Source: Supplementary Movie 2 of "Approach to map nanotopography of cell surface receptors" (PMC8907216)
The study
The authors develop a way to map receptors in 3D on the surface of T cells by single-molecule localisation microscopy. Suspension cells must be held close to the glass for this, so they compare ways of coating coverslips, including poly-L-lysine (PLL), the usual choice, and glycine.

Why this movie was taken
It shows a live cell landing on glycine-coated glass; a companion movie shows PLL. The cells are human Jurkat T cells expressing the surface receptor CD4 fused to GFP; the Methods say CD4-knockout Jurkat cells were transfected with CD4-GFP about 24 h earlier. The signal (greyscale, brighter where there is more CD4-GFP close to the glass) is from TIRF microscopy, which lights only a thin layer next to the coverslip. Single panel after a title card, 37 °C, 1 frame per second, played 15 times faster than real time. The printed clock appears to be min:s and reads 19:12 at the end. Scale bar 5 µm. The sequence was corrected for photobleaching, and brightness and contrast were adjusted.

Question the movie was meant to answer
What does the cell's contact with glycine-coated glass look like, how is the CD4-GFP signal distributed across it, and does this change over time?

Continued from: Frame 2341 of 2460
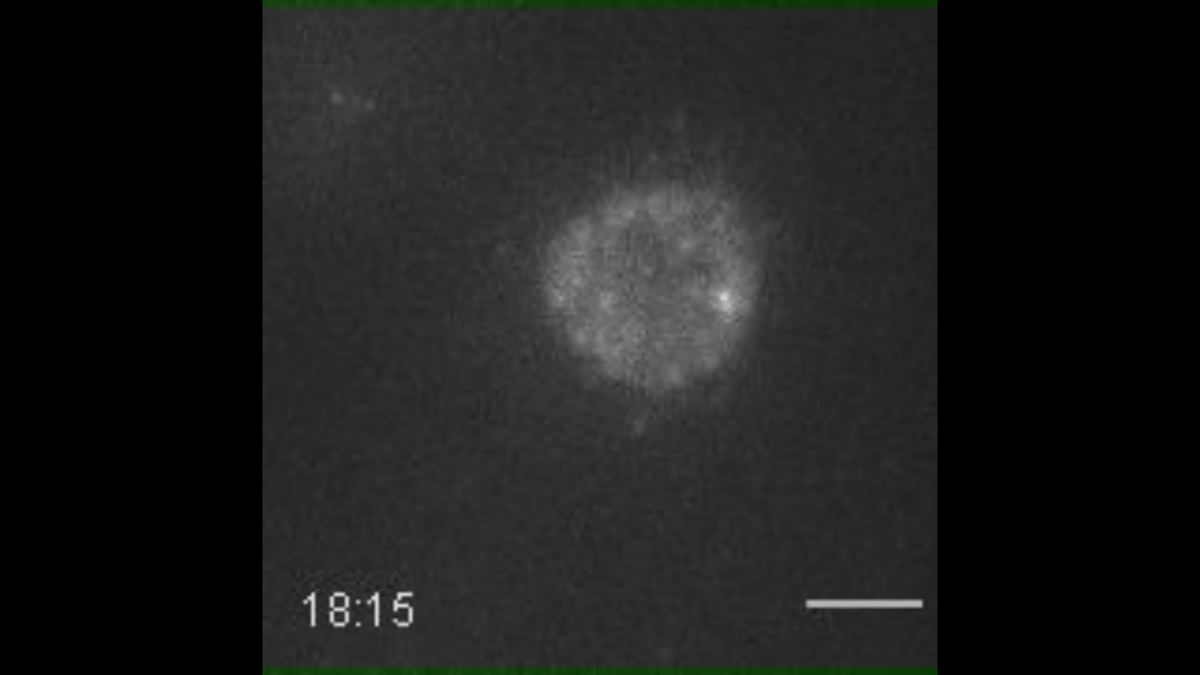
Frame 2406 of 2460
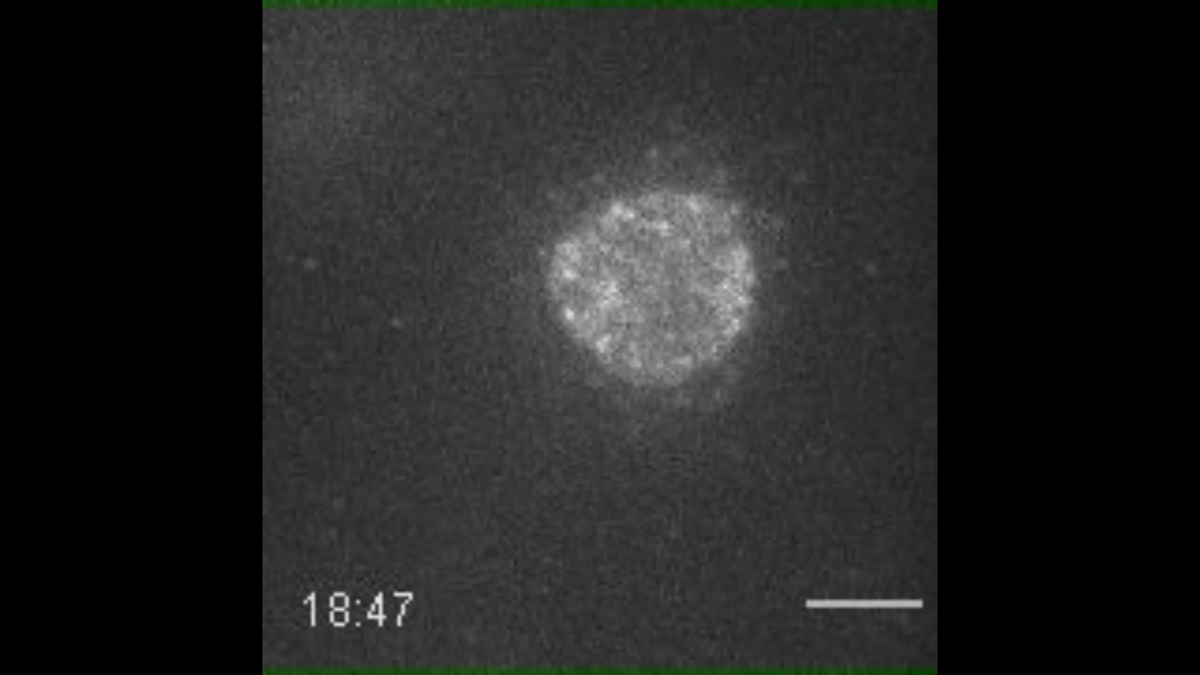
The T cell keeps its contact near 9 µm and becomes rounder, losing the blunt left corner and the slight point at its lower pole by 18:47. Fine mottling is sharp in this view, so this rounding is not just defocus and probably reflects edge membrane drawing in or lifting.

The right flank stays prominent: its compact focus gives way to several small CD4-GFP foci by 18:20, gathers into a patch at 18:37–18:42, stands out as one compact focus at 18:45 when the view softens again, then spreads along the margin as sharpness returns at 18:47. The same site lighting up in each soft view supports a structure slightly above the glass, with microvilli or a ruffle meeting the glass beneath it. Local CD4 enrichment there remains possible.

The lower spot is distinct at 18:42 on its old site but lost by 18:47, too recently to call release; the nearer upper spot persists. The centre stays about 15% dimmer than the margin and never empties, so sorting is still not shown.

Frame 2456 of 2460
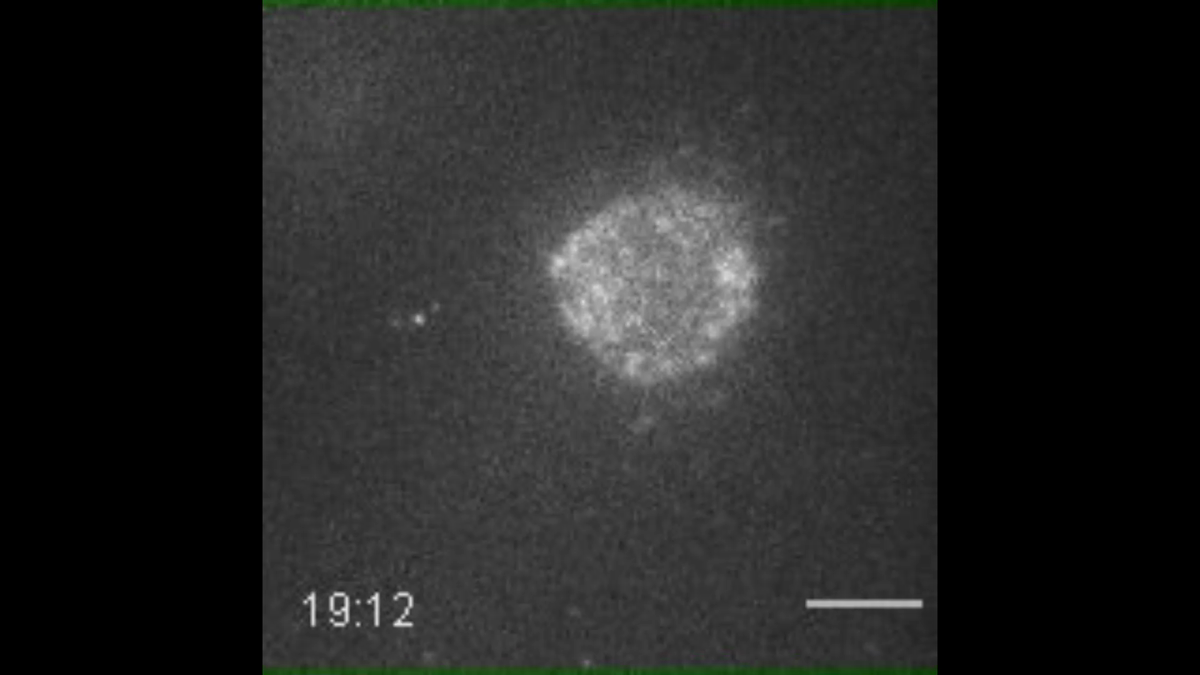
The T cell ends the movie still attached, its dense contact about 9 µm across and its edge still remodelling. The rounding at 18:47 was temporary: the blunt left corner is back by 18:52 and lasts to 19:12, so membrane there probably lifted and settled again or briefly retracted. The lower spot also returns within about 0.7 µm of its site, at 18:52, 19:05 and 19:12, so its loss was probably not release.

CD4-GFP on the right flank shifts from a patch to short ridges and back to a compact focus by 19:12, while patches on the left flank flare for a few seconds at 19:02 and 19:07. The dimming at 19:05 includes the background, so it is not CD4 loss.

Over 19 minutes, this cell spread quickly, reached its widest contact at about 4:30, then slowly lost around 40% of that area while staying attached. Its contact stayed mottled, with a brighter margin after the first four minutes. CD4-GFP never cleared from the dimmer centre, which fits an uneven, moving membrane better than stable sorting, though height and receptor density remain inseparable here.

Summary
A T cell meets a surface through actin-supported microvilli, ruffles and filopodia, then balances protrusion and adhesion against cortical tension. In TIRF, CD4-GFP shows this as receptor amount combined with membrane closeness to the glass.

At 0:00 this Jurkat cell touched glycine over a patch about 6 × 3 µm. By 17 s rods and spots reached the glass ahead of the body, and by 30–35 s membrane bridged the gaps, giving an 8–9 µm contact. Over the next minutes lobes gave way to spikes, probably through actin remodelling, and the contact peaked at nearly 12 µm across around 4:30.

From about 5:30 it drew in slowly, to roughly 10 µm by 10 minutes and about 9 µm at the end, losing around 40% of its peak area. The long spike fringe, still present at 15:00, thinned to mostly faint spots by about 17:00. The cell stayed attached to 19:12, while interior CD4-GFP patches rearranged within seconds.

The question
The movie answers partly. Contact on glycine is quick, limited and dynamic: it spreads within a minute, peaks within five and slowly contracts, with a turning-over edge (0:00–0:35, 4:30, 13:42, 19:12). CD4-GFP is mottled throughout and reaches the protrusions. The middle is the brighter part until about 3:30. From about 4:00 the margin is brighter, by about a tenth at first and by a fifth or more around 14–16 minutes. The centre never empties and briefly evens out near 9:00.

In the companion movie, one cell on PLL spreads to more than twice this area (roughly 300 against 118 µm²) with a smoother signal, so glycine appears to limit spreading and smoothing. With one cell per surface and adjusted brightness, this is only an indication. The movie cannot separate receptor density from membrane height, resolve individual microvilli or show that topography is preserved, and bleaching correction limits brightness comparisons over time.

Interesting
1. One lower protrusion kept its tip within about 1 µm from 3:22 to about 12:50 while its shaft faded and returned, then slid inward by 14:12. A right-flank filament also kept its tip place for at least five minutes, to 15:35. This suggests a few firm anchors among short-lived contacts. Interference reflection with labelled actin and integrins would test it.

2. The contact shrank from about 5:30, and its spikes gave way to spots between about 15:30 and 17:00. Fading signal may exaggerate the loss of spikes, but the shrinkage holds at several thresholds. The spreading programme may have ended, actomyosin tension risen, or light damaged the cell; the PLL cell also shrinks late, so glycine need not be the cause. Cells fixed at 18 minutes without prior illumination would check damage; myosin inhibition would test tension.

3. The brighter margin survived defocus at 15:42, so it is probably real, but its cause is uncertain. A raised centre seems likelier than less CD4. Variable-angle TIRF with a uniform membrane dye would separate them: a constant CD4-to-dye ratio would favour height. The compact right-flank focus that stands out in soft views (16:50, 17:27, 18:15, 18:45) may be a fold or CD4-containing compartment just above the glass, which the same imaging would show.

